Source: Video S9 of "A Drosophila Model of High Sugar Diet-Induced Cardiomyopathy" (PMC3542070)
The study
The authors keep adult flies on low-sucrose (0.15 M) or high-sucrose (1.0 M) food, film their exposed, beating hearts at high speed, and test what particular metabolic and signalling genes do in heart function. The fly heart is a linear muscular tube.

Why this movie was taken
It belongs to the set on the hexosamine biosynthetic pathway, a route that uses glucose. The fly is GMH5>GFAT-IR: the cardiac driver gmh5-GAL4 expresses an RNAi construct against GFAT, a key enzyme of this pathway. It was fed the low-sucrose diet for three weeks after eclosion. Companion movies show a driver-only fly on low sucrose and the same knockdown on high sucrose. It is a single greyscale view of the live heart; no fluorescent marker is mentioned. The methods give 100–140 frames per second for such recordings; the exact rate for this file, the playback speed and the scale are not given, and no clock is printed.

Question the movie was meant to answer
How does the heart beat in this fly, in rate, regularity and extent of wall movement?

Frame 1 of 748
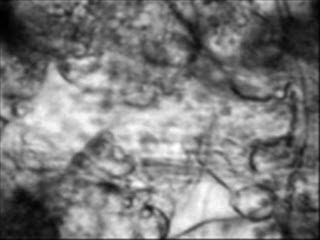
The adult fly heart is a muscular tube along the dorsal abdomen, one layer of cardiomyocytes thick, here exposed and still able to beat. In such preparations the beat is myogenic: ion currents in the cardiomyocytes drive calcium release, their mostly circular myofibrils shorten, and the walls close on the lumen to push haemolymph along. Relaxation, helped by the elastic pull of alary muscles and matrix, reopens the tube, which refills through valved ostia.

In this fly the cardiac driver targets GFAT, which makes glucosamine-6-phosphate from fructose-6-phosphate and glutamine. Knockdown should lower UDP-GlcNAc, the sugar donor for glycosylation and O-GlcNAc modification of proteins. On low sucrose, the movie asks whether the heart needs this pathway even without sugar overload; knockdown efficiency cannot be seen here.

The heart probably occupies the pale, lengthwise band across the field, with faint lengthwise streaks that may be ventral longitudinal muscle fibres. Granular tissue alongside is probably fat body, and the rounded, dark-rimmed profiles could be pericardial nephrocytes or fat cells. The tube looks fairly open, but its edges are indistinct in this unlabelled view, and one frame cannot separate diastole from partial contraction or reveal rate or rhythm.

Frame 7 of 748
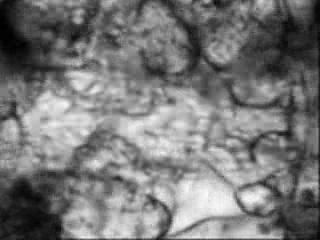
The heart completes a contraction and most of its relaxation in this interval. By frames 3 to 5 the cardiomyocytes have shortened: the tube narrows from both sides, its lower wall pulls toward the midline so that the clear space outside widens, and the attached rounded cell, probably a pericardial nephrocyte, is drawn in with it. By frame 7 wall and cell have moved back nearly to where they started, so frame 1 was close to diastole.

Beside the attached cell, near one end of the visible tube, two rounded lobes facing each other meet during contraction and separate again on reopening; the widest part of the lumen lies at the opposite end. Closing in systole would suit ostial lips, which stop haemolymph leaving the tube. It fits intracardiac valve cells less well, since in larvae these seal the lumen in diastole and open in systole (PMC11925464). Cells outside the tube, pulled together by the wall, are also possible.

Clear inward movement shows that contraction and recoil still work despite the GFAT knockdown. Six frames would last only about 50 ms at the recording rate, probably too short for a fly contraction and recoil, so this file may skip frames and timing cannot be read yet.

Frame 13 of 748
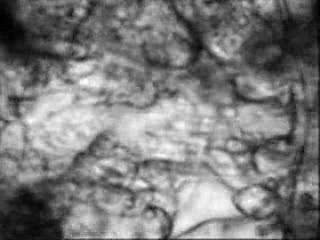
The heart finishes relaxing and then rests in diastole. Most of the remaining movement falls just after frame 7: the facing lobes move further apart, mid-tube reopens, and the wide chamber at the other end of the visible tube expands. By frame 9 the lobed end, mid-tube and the attached rounded cell are close to rest. The upper wall of the wide chamber is slower, with about a third of its excursion still to recover at frame 9 and almost none by 13. Relaxation is therefore a fast recoil with a slow tail, and filling has probably reached a plateau only by the end of the interval.

Underneath, the cardiomyocytes have probably pumped calcium back into the sarcoplasmic reticulum through SERCA, letting the cross-bridges release while elastic recoil holds the lumen open. Fine curved bands now show in the wide chamber, possibly circular myofibrils of the relaxed wall.

The return to a relaxed phase argues against sustained contraction (tetany) here despite GFAT knockdown. With only one beat seen so far, neither rate nor regularity can be judged.

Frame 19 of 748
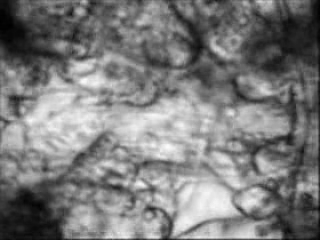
The heart stays in diastole throughout: both walls, the facing lobes and the attached rounded cell hold their positions from frame 13 to 19, with no partial contraction or local twitching. The tube has been open since about frame 8, at least 11 frames, against roughly six for the preceding contraction and fast recoil together, so in this beat the heart rests longer than it moves.

During this pause the cardiomyocytes are probably repolarised, with cytosolic calcium kept low, while pacemaker currents bring the membrane back toward threshold. The lumen stays open because no cross-bridge force opposes the elastic supports.

The short oblique bands in the wide chamber are crisper and fit circular or spiral myofibrils in the wall; the sharpening is probably video compression settling on a still wall. Regularity still needs the next beat.

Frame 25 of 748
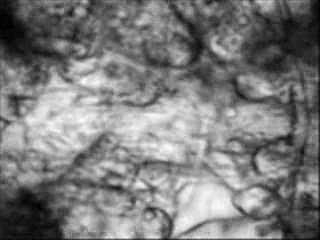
The heart is still resting in diastole. Both walls, the facing lobes and the attached rounded cell keep their relaxed positions from frame 19 to 25, and no part of the visible tube begins to shorten. The pause now spans at least 17 frame steps (8 to 25), nearly three times the roughly six taken by the preceding contraction and relaxation.

The plateau fits cardiomyocytes whose calcium stays too low to engage cross-bridges, with tube diameter set by the elastic balance between wall, matrix and alary muscles. The lack of further widening supports the idea that filling ended early and that the heart is now waiting for its next pacemaker depolarisation. Whether this wait is normal, or a pause lengthened by GFAT knockdown, cannot be decided before the next beats are seen and compared with the driver-only fly.

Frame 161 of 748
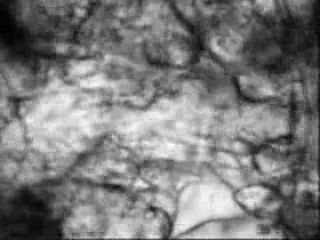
The heart beats five more times between frames 25 and 137, near 33, 53, 81, 105 and 131, and each time it relaxes to about the same diameter. Through the pause at frames 137 to 149 the walls, facing lobes and attached rounded cell sit where they did at frame 25, so the tube has neither dilated nor stiffened into a partial contraction. After 131 the heart appears fully relaxed within two frames, with no recoil, so part of that beat is probably missing from the file and the next interval is unreliable.

The cardiomyocytes then shorten quickly: by frame 153 the lower wall has moved toward the midline, the facing lobes have closed together, and curved folds, probably inner wall or valve lips, stand out across the lumen. The attached cell is drawn inward and rounds up, probably because the wall no longer presses it. Contraction holds through 155, consistent with calcium staying high enough to keep cross-bridges engaged. The wall has mostly recoiled by 157 to 159 and has nearly settled by 161, the wide chamber marginally last.

Contractions are about 20 to 28 frames apart, with little variation in strength; diastole outlasts contraction and fast recoil.

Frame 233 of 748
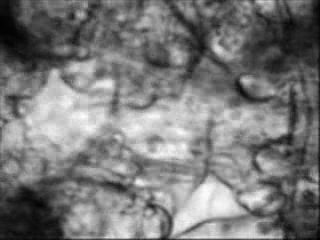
The heart completes two more contractions, near frames 181 and 209, each followed by a long rest, then begins its next systole. The walls are closed in at 209, have largely recoiled by 213, and hold steady through 231, so the fast-motion, long-diastole pattern recurs.

At frame 233 shortening is uneven. The wall is drawn to a point on both sides at one level, joined by a dark crease across the tube, and a second crease marks the edge of the wide chamber. Beside the crease the lower wall bulges outward, while the lobes and attached cell have barely moved. Probably some circular myofibrils have engaged first and the haemolymph they displace stretches still-slack neighbours. The same creases appear at earlier onsets (51, 77, 151) and, on the way out of systole, at 83, which suggests fixed structures, perhaps cell junctions or ostia, that fold at the start and end of a beat.

Onset to onset, the last two cycles take about 27 to 28 frames each, a fairly steady spacing. Nothing here ties it to GFAT.

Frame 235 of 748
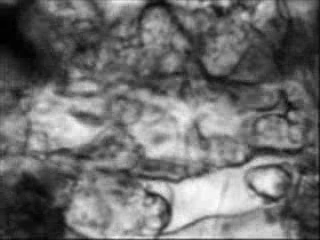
The heart has gone from patchy shortening to full systole in two frames, which confirms that frame 233 was the start of a beat. The lower wall, then drawn in at one point with slack bulges beside it, now runs as a smooth edge close to the midline. The point itself has moved little while its neighbours have caught up, so recruitment of more circular myofibrils has probably erased the creases.

The upper wall has also moved in, and the facing lobes have closed together. The attached cell has been pulled inward and has rounded up, as in the beat at frame 153. At the opposite end the wide chamber narrows from both sides and a dark fold, probably buckled inner wall or a valve lip, stands out inside it.

The lobed end and the wide chamber both shortened after the mid-tube site between them. This fits excitation spreading outward from mid-tube in this beat, although local mechanical drag could produce the same order. Contraction thus spreads to the whole visible tube despite GFAT knockdown.

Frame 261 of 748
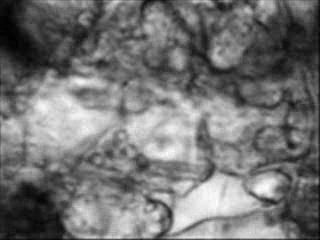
The heart finishes one beat, rests and starts the next with the same uneven shortening seen at frame 233. By frame 239 the walls have largely recoiled, and by about 245 they have settled near the usual diastolic diameter, where they stay through 259.

At frame 261 the lower wall is again drawn to a point beside a dark crease in mid-tube, with a second crease at the edge of the wide chamber. The facing lobes are now partway closed and the attached cell is drawn inward, so this is probably slightly later in the sequence than frame 233. The repeat supports fixed sites that engage or fold first, perhaps cell junctions or ostia, although a single view cannot locate the pacemaker.

Onset to onset is about 28 frames, close to the two cycles before it. Such consistent spacing suggests a steady rhythm over these beats despite GFAT knockdown, but a longer run is needed.

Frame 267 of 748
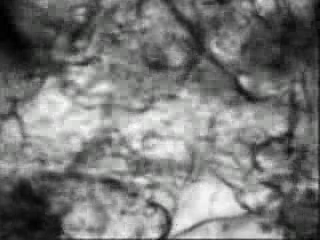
The heart completes this beat's systole and recoils almost to its diastolic width in six frames. By frame 263 the shortening has spread along the visible tube: the lower wall, drawn to a point at frame 261, is smooth and close to the midline, the crease beside the wide chamber has gone, and the facing lobes are pressed together. The cardiomyocytes hold that state to about 265. By 267 the wall has swung outward, the lobes are widely separated, the fold inside the wide chamber has gone, and the attached cell is pushed away and flattened again.

Onset to near-relaxation is roughly six frames, as in the beat that began at 233, so both contraction duration and extent look repeatable. Prompt release fits rapid calcium removal plus elastic recoil, with no lingering contraction despite GFAT knockdown. Although frame 267 is blocky, the lobed end is already close to its resting position, while the upper wall of the wide chamber is still well inside its own, so the delay in reopening belongs to the chamber rather than the lobes.

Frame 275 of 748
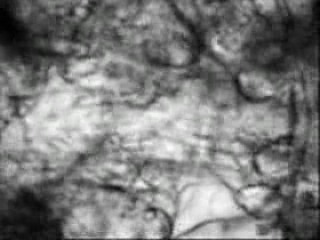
The heart completes the last step of relaxation and enters diastole again. Just after frame 267 mid-tube, the attached cell and the facing lobes finish their small remaining movements. The wide chamber settles more slowly: its upper wall is still short of its resting position at 269, eases outward over the next few frames, and is level by 275. The chamber therefore finishes last again, as after the first beat, while the lobed end at the other side of mid-tube does not. The lag could reflect later repolarisation and calcium removal there, or slower refilling of a larger chamber; this view cannot separate them.

From about 271 to 275 the walls hold nearly still, with no second contraction or local twitching. The cardiomyocytes are probably repolarised and low in calcium, with elastic supports keeping the lumen open. The return to the usual width shows no build-up of residual tension despite GFAT knockdown.

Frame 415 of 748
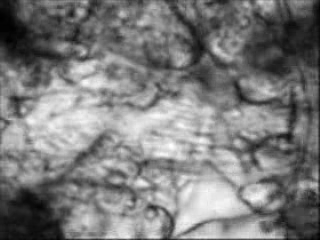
The heart beats six more times, near frames 285, 313, 333, 355, 373 and 391, with full shortening and quick recoil each time, but the rhythm quickens. Cycles of about 23 to 28 frames give way to four of about 18 to 23 between 311 and 388. Diastole shortens while contraction does not, probably because the pacemaker fires earlier. Between 319 and 329 the whole preparation, including tissue outside the heart, also shifts slightly, so the unsettled chamber wall then is not purely cardiac.

The start of the beat looks different too. At 353, 371 and 389 the attached cell and lobed end move before the wide chamber, and the lower wall stays straight rather than drawn to a point. Excitation may now reach the lobed end first, though a small change in position or mechanical load could do the same.

At 391 the tube is closed in; it is nearly relaxed by 397 and steady to 413. Resting wall positions closely match frame 275, so the cardiomyocytes show neither progressive dilation nor residual tension despite GFAT knockdown. The lengthwise mid-tube streaks look sharper and fit ventral longitudinal fibres. At 415 the attached cell and lobed end have begun to move inward, probably the next onset.

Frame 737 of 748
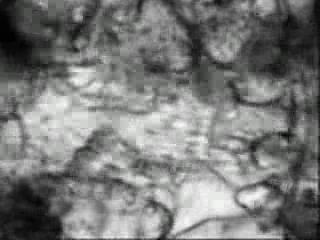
The heart contracts fifteen more times over this long interval, from frame 417 to 733, and is caught at 737 late in relaxation, having been fully contracted at 733 to 735. Cycles mostly take about 22 to 26 frames, but three between 534 and 582 shorten to about 13 to 18. The extra-early beat near 567 still shortens the tube and recoils fully, so the cardiomyocytes had recovered enough calcium release for a strong contraction after a brief diastole. A mid-tube crease returns at some onsets (439, 513) and is absent at others (709), so the way contraction starts varies.

At 737 mid-tube is nearly at its usual width and the attached cell has returned outward. The wide chamber lags: its sloping wall still sits further into the lumen than at frame 415, its upper wall has recovered only about half its excursion, and a curved fold stands at its far end. This fits the late reopening of the chamber in earlier beats.

Rest positions barely change across the interval, so the heart shows no progressive dilation or arrest despite GFAT knockdown, although only the driver-only fly can show whether rate or extent is altered.

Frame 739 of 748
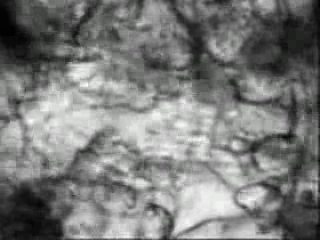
The heart is finishing relaxation, with the last clear movement in the wide chamber, at the opposite end from the facing lobes. From frame 737 to 739 the chamber's sloping lower wall draws back slightly from the lumen and its upper wall moves outward further than any other part. The facing lobes part a little more, while mid-tube and the attached cell move only slightly. The faint crease across mid-tube is still there as the heart relaxes, so its presence alone does not signal an onset.

The chamber again reopens last, as after frames 7 and 267, so the local delay persists to the end of the recording. Possibly its cardiomyocytes clear calcium and release cross-bridges later, or a larger chamber simply refills more slowly. Relaxation therefore still runs close to completion despite GFAT knockdown, and most or all of the remaining frames should be diastole if the rhythm holds.

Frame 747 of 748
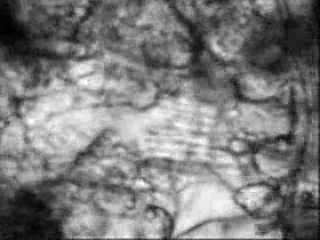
The heart settles into diastole as the recording ends. The wide chamber completes its slow tail first, its walls easing outward by a small remaining amount until about frame 743 to 745; the facing lobes, mid-tube walls and attached cell hardly move, and no part of the tube twitches or begins to shorten. The cardiomyocytes are probably repolarised with low cytosolic calcium, while elastic supports hold the lumen open. The lengthwise fibres in mid-tube and the curved bands in the chamber sharpen, probably only as compression settles on a still wall.

With an average cycle of 23 to 24 frames and the last contraction near 733, the next would fall after the file ends, so this pause does not test the rhythm.

Overall, 32 contractions show repeatable shortening, slightly late chamber reopening and full relaxation despite GFAT knockdown. The rhythm is fairly regular, with two runs of early beats; absolute rate, and any difference from the driver-only fly, cannot be read from this movie alone.

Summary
The fly heart is a myogenic tube. Pacemaker depolarisation raises calcium in the cardiomyocytes, circular myofibrils shorten, and calcium removal and elastic recoil then reopen the lumen. Here the heart beat throughout, contracting 32 times from about frame 5 to 733. Contraction and fast recoil took roughly six frames, followed by a slow tail and usually a longer diastole. At many onsets shortening began at a mid-tube crease (51, 77, 151, 233, 261); at others the lobed end moved first (353, 371, 389, 415). The wide chamber, at the opposite end from the facing lobes, shortened slightly after mid-tube in almost every beat and settled last. Resting wall positions barely changed, so there was no progressive dilation.

Cycles were mostly 20–28 frames, but shortened to about 18–23 between frames 311 and 388 and about 13–22 between 512 and 582. One recoil, after frame 131, is missing, so the file probably has a gap there.

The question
The movie answers partly. Rate: 32 beats in 748 frames, averaging 23–24 frames per cycle. Beats per second are unknown. Taking 100–140 frames per second literally gives about 4–6 Hz, not impossible since larval hearts beat 3.5–4 times a second (PMC3003684), but the driver-only movie would then run near 8–11 Hz, so frames were probably skipped. Regularity: fairly regular (standard deviation about 4 frames), with two runs of early beats but no arrest or sustained contraction. Extent: strong, repeatable inward movement and full relaxation, though without a scale or clear edges I cannot give fractional shortening.

In the driver-only movie on low sucrose, the heart contracts about 57 times in 751 frames at very uneven intervals (mean 13, range 6–32). The knockdown on high sucrose gives 46 evenly spaced beats (mean 16, standard deviation 1.4). Both knockdown hearts are therefore slower per frame and steadier than this control, if frame rates match. One fly per condition cannot establish a GFAT effect.

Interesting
1. Two runs of early beats shorten diastole, while systole stays similarly brief. These could be bursts of pacemaker firing or ectopic beats. Around 319–329 the whole preparation also shifts, so body movement may contribute. I am fairly sure of the short intervals, unsure of their cause. Test: raw high-speed recordings from many flies and controls, with intracellular recording.

2. The wide chamber shortens and settles last. It may be activated later and clear calcium later, or a larger chamber may refill more slowly. The order is consistent, but the lag at onset is under one frame, below the sampling step. Test: GCaMP imaging alongside wall motion.

3. The leading site varies: a mid-tube crease in most early beats, the lobed end in many from 285 onward. The creases may be junctions or ostia, or myofibrils activated early; the shift may be a changed pacemaker site or changed load. I am moderately sure of the pattern. Test: phalloidin and junction staining after filming, plus voltage imaging to see where excitation starts.

